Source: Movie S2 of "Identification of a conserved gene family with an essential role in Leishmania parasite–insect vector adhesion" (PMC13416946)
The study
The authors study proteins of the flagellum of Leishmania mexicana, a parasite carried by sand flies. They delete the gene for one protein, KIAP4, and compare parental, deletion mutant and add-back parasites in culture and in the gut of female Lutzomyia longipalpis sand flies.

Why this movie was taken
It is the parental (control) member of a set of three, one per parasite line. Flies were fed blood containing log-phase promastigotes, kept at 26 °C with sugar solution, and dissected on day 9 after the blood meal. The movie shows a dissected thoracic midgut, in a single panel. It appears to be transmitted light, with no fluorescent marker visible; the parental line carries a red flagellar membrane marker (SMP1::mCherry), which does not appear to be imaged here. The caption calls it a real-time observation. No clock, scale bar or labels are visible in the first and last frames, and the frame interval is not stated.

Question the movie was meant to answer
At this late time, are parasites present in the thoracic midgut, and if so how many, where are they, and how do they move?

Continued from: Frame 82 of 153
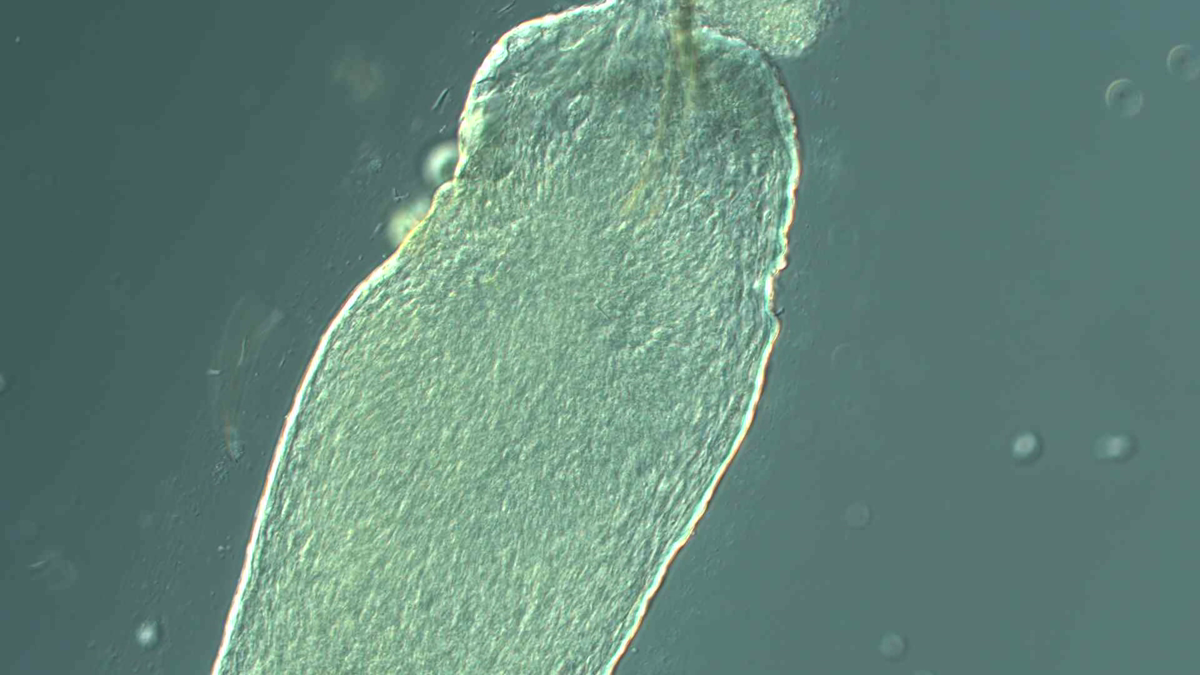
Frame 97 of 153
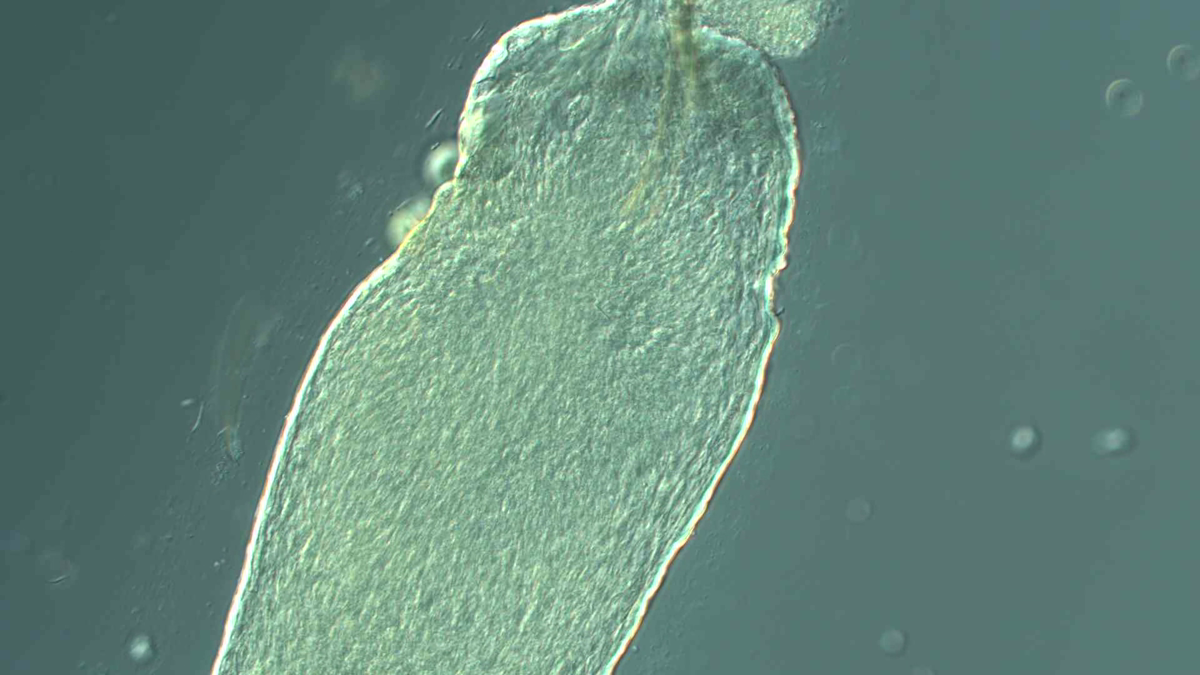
A newly visible promastigote across the gut swims inward under its own power. The slender cell comes faintly into focus outside the wall, moves steadily toward the epithelium, flattens its tilt and dims, probably slipping out of focus. The rounded bodies nearby only creep forward, several times more slowly and in another direction. Flow at another depth cannot be excluded, but flagellar traction explains this path better than drift. Its flagellum is unresolved, so which end leads is hidden.

On the other side, most escaped cells continue rearward and outward. The flat cell goes two to three times as far as the rear droplet. The bending cell catches up with it, curving one way and then the other, and comes to lie beside it. The short cell that had passed the swimmer near the wall also follows the drift. The paired rods far outside keep edging toward the gut, one fading so that a single slender body remains.

The parallel pair near the valve travels only slightly farther than the droplet, so it is mostly carried.

The midgut wall does not contract, and the packed luminal grains keep their places.

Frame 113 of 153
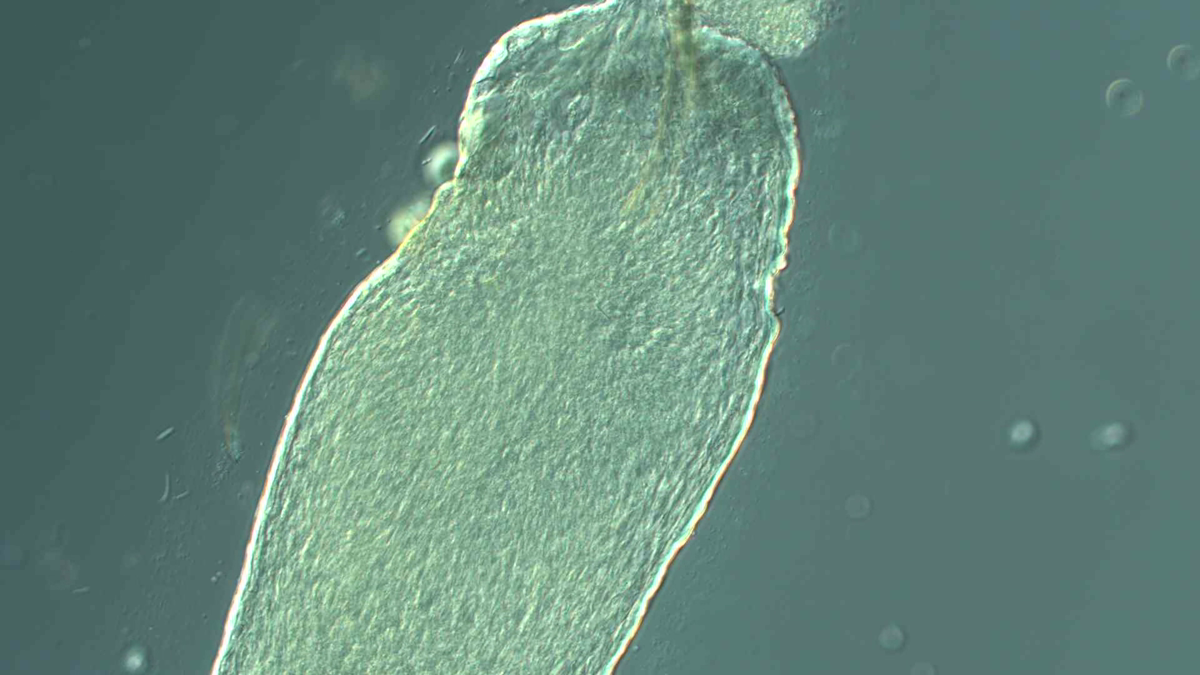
The promastigote across the gut completes its inward run. After dimming briefly it brightens again, steepens, keeps moving inward and slightly rearward, then lies nearly flat at the epithelium beside the indented wall before disappearing. It has covered nearly three lengths of the longest escaped cells in a little over twenty frames, while rounded bodies nearby hardly move, so flagellar traction remains the likeliest cause. One run toward the wall could still reflect local inflow at another depth, and nothing shows the cell entering the gut.

On the other side, the two neighbouring parasites separate: the flat one tilts and goes two to three times as far as the rear droplet, while the curved one swings upright and goes about five times as far, with the short cell travelling close beside it. Starting so close together, they probably differ in swimming or depth. The small outlying cell still heads toward the gut, against the sideways drift, whereas the parallel pair drifts with the droplet.

The midgut wall does not contract, and its packed grains still lie where they lay earlier.

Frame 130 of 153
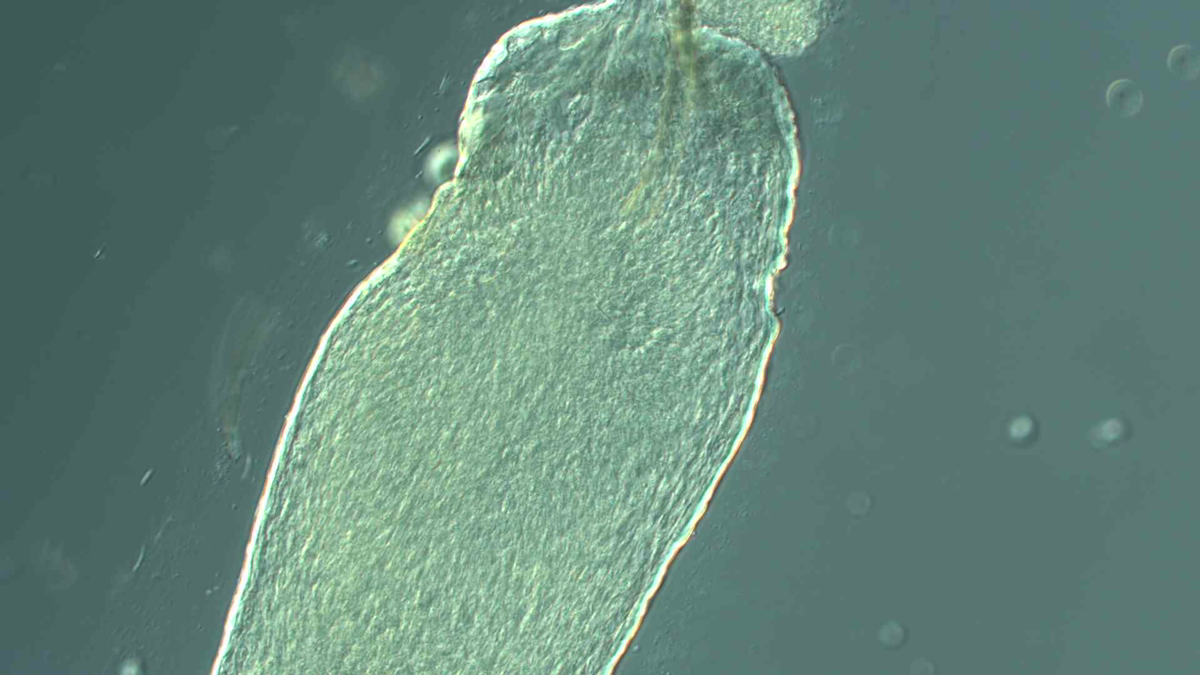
The escaped promastigotes keep turning at different rates, and one takes up a course against the flow close to the gut. A slender cell comes into focus between the tip of the curved tube and the wall and edges forward while particles around it drift rearward. It is slow, but its direction favours swimming.

The formerly flat cell flattens further, then swings progressively to a steep tilt, covering about four times the distance of the parallel pair. Its curved neighbour goes about six times as far and straightens, ending as a long, gently bowed rod. Both follow the drift, so flow probably supplies much of the travel. The short cell beside them is carried the same way and goes faint as it leaves focus. The small outlying cell fades after its long approach toward the gut.

A compact body appears in the open fluid outside the valve region, barely moves, and lengthens into a short rod, so it is probably a promastigote first seen end-on.

Across the gut I see no further inward run, so the earlier one stays isolated.

The midgut wall does not contract, and the packed luminal grains remain in place.

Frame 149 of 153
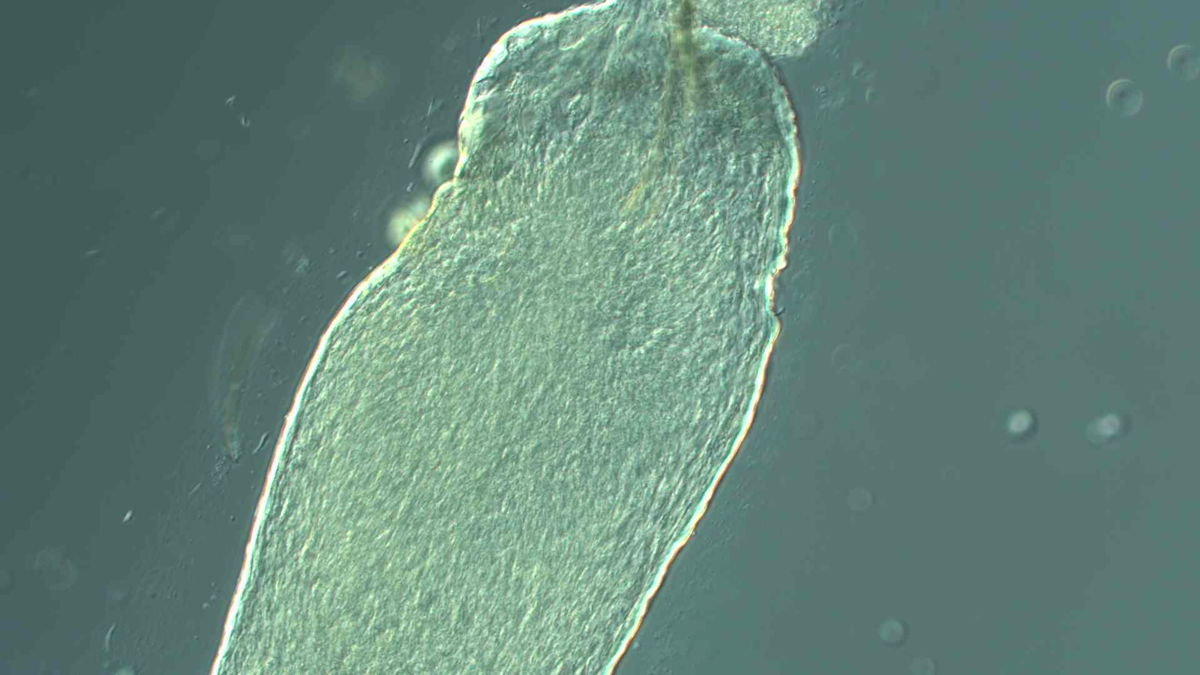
A short escaped promastigote reverses and swims back against the flow. The short cell that had been carried beside the bowed one, or another in its place, comes out of its faint phase travelling gutward and forward, and goes more than twice as far as particles nearby, in nearly the opposite direction. A turn from being carried to heading upstream is hard to explain without a beating flagellum. The slender cell by the tip of the curved tube also keeps moving forward along the wall, against the drift.

The steep cell shortens into a brighter, compact rod, probably swinging partly end-on, and goes three to four times as far as the parallel pair near the valve. Its bowed neighbour goes about seven times as far and stays curved; both follow the drift. Two other bodies in the open fluid outside the valve region flash as bright spots and short rods, probably turning end-on.

Across the gut, one or two small bodies appear late beside the valve region, too briefly to call swimming.

The midgut wall does not contract. Its lumen looks heavily colonised, and its grains still keep their places.

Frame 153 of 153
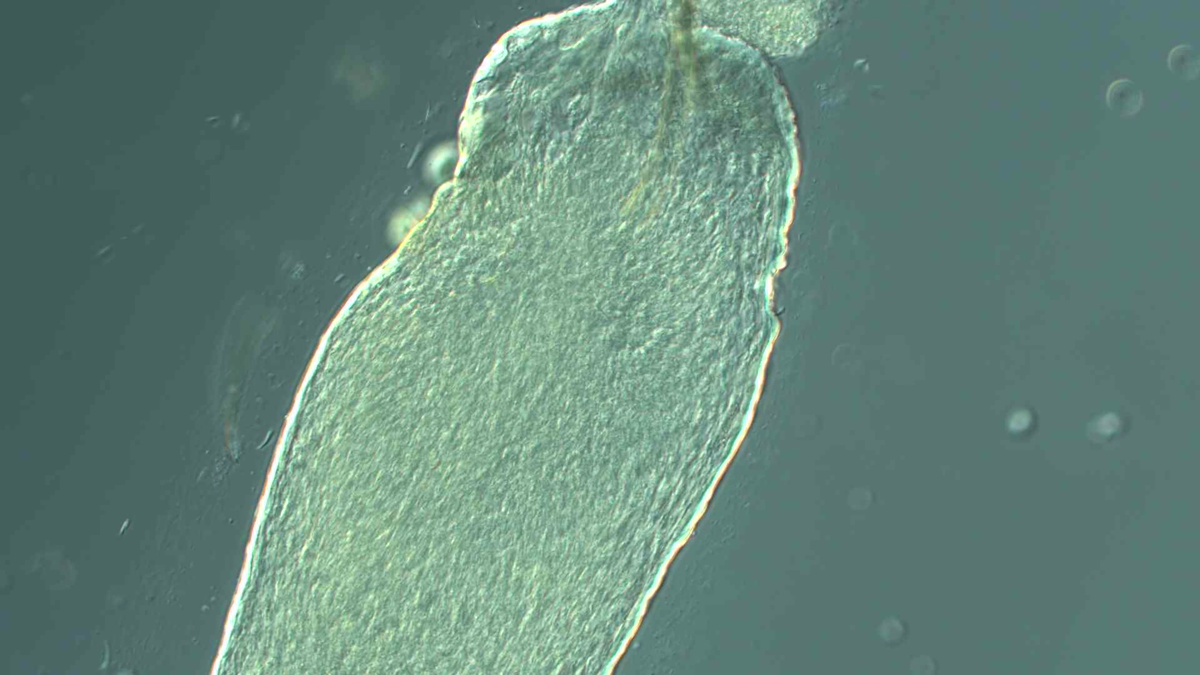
Two escaped promastigotes are still heading against the drift in the last frames: the short cell that came about keeps moving gutward and forward, and the slender one beside the wall bends into a gentle S as it edges forward. The compact, steep cell lengthens again and tilts, which supports my reading that it had swung partly end-on. Beside the valve region across the gut, a small body alternates between an upright crescent and a flatter shape with almost no net travel, probably a promastigote rocking in place. The flow on both sides has slowed markedly since the start, so it was probably left over from mounting the gut.

The midgut ends as it began, distended and uncontracted. Its packed grains have spread only slightly, by less than a fifth of a long parasite's body length, and most can still be matched to the first frame. The parental line therefore probably fills the thoracic midgut by day 9 with parasites held almost immobile, by crowding or gel, while escaped cells can swim. They cannot be counted, and this movie alone says nothing about KIAP4.

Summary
In sand fly infections, Leishmania promastigotes are known to multiply in the abdominal midgut, move forward and crowd behind the stomodeal valve, where a secreted gel can hold them. Here the dissected midgut stays distended and uncontracted from frame 1 to frame 153, its lumen filled to the probable valve region with fine, elongated, roughly axial grains, probably promastigotes. They hardly move: most grains can be matched from the first frame to the last, having spread by less than a fifth of a long parasite's body length.

Outside, slender parasites, probably released at dissection, turn, bend and are mostly carried by a local flow that slows through the movie. Some swim against it. One small cell works toward the gut from frame 1 and probably is the one that reaches the wall near frame 77. Across the gut, one cell swims outward and forward around frames 37–57, a thin process leading, and another makes a single inward run in frames 88–110. A short cell, probably one carried rearward until about frame 129, heads back upstream to the end.

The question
The movie answers most of it. Parasites are present: slender, bending cells outside the gut are visible throughout, clearly in frames 61 and 113. The lumen is probably packed along the whole visible thoracic midgut up to the valve region (frames 1–153), but no count is possible. Luminal parasites are almost immobile, with no stream and no visible jostling; escaped ones can swim. This matches parental L. mexicana in earlier work, which could not move freely in the midgut and lay in secreted gel when it was ruptured (PMC11322530). In the companion movies the mutant's luminal pattern reshuffles within tens of frames, while much of the add-back's stays as fixed as here; with one gut each, that is only suggestive. With no clock or scale, absolute speeds are unavailable.

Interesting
1. The packed luminal contents stay aligned with the gut axis and almost motionless, while escaped cells swim. Gel, crowding or attachment might hold them. Confidence is high that the pattern is fixed, moderate that it is parasites rather than partly wall, and low for the cause. Rupturing the gut and following fluorescent parasites, with and without gel disruption, would separate these.

2. The distended midgut wall never visibly contracts; its width changes by less than about 1%. Parasite load or gel might suppress peristalsis, but dissection, or too short a recording, could explain it equally well. Longer recordings of uninfected and infected guts, dissected identically, would test it.

3. Several escaped cells travel upstream, two of them ending at the gut wall (near frames 77 and 110). This could be attraction to the tissue, trapping near a surface or chance. Confidence in swimming is high, and in attraction very low. Tracking parasites alongside inert beads and immobilised parasites, at several depths, would distinguish these.

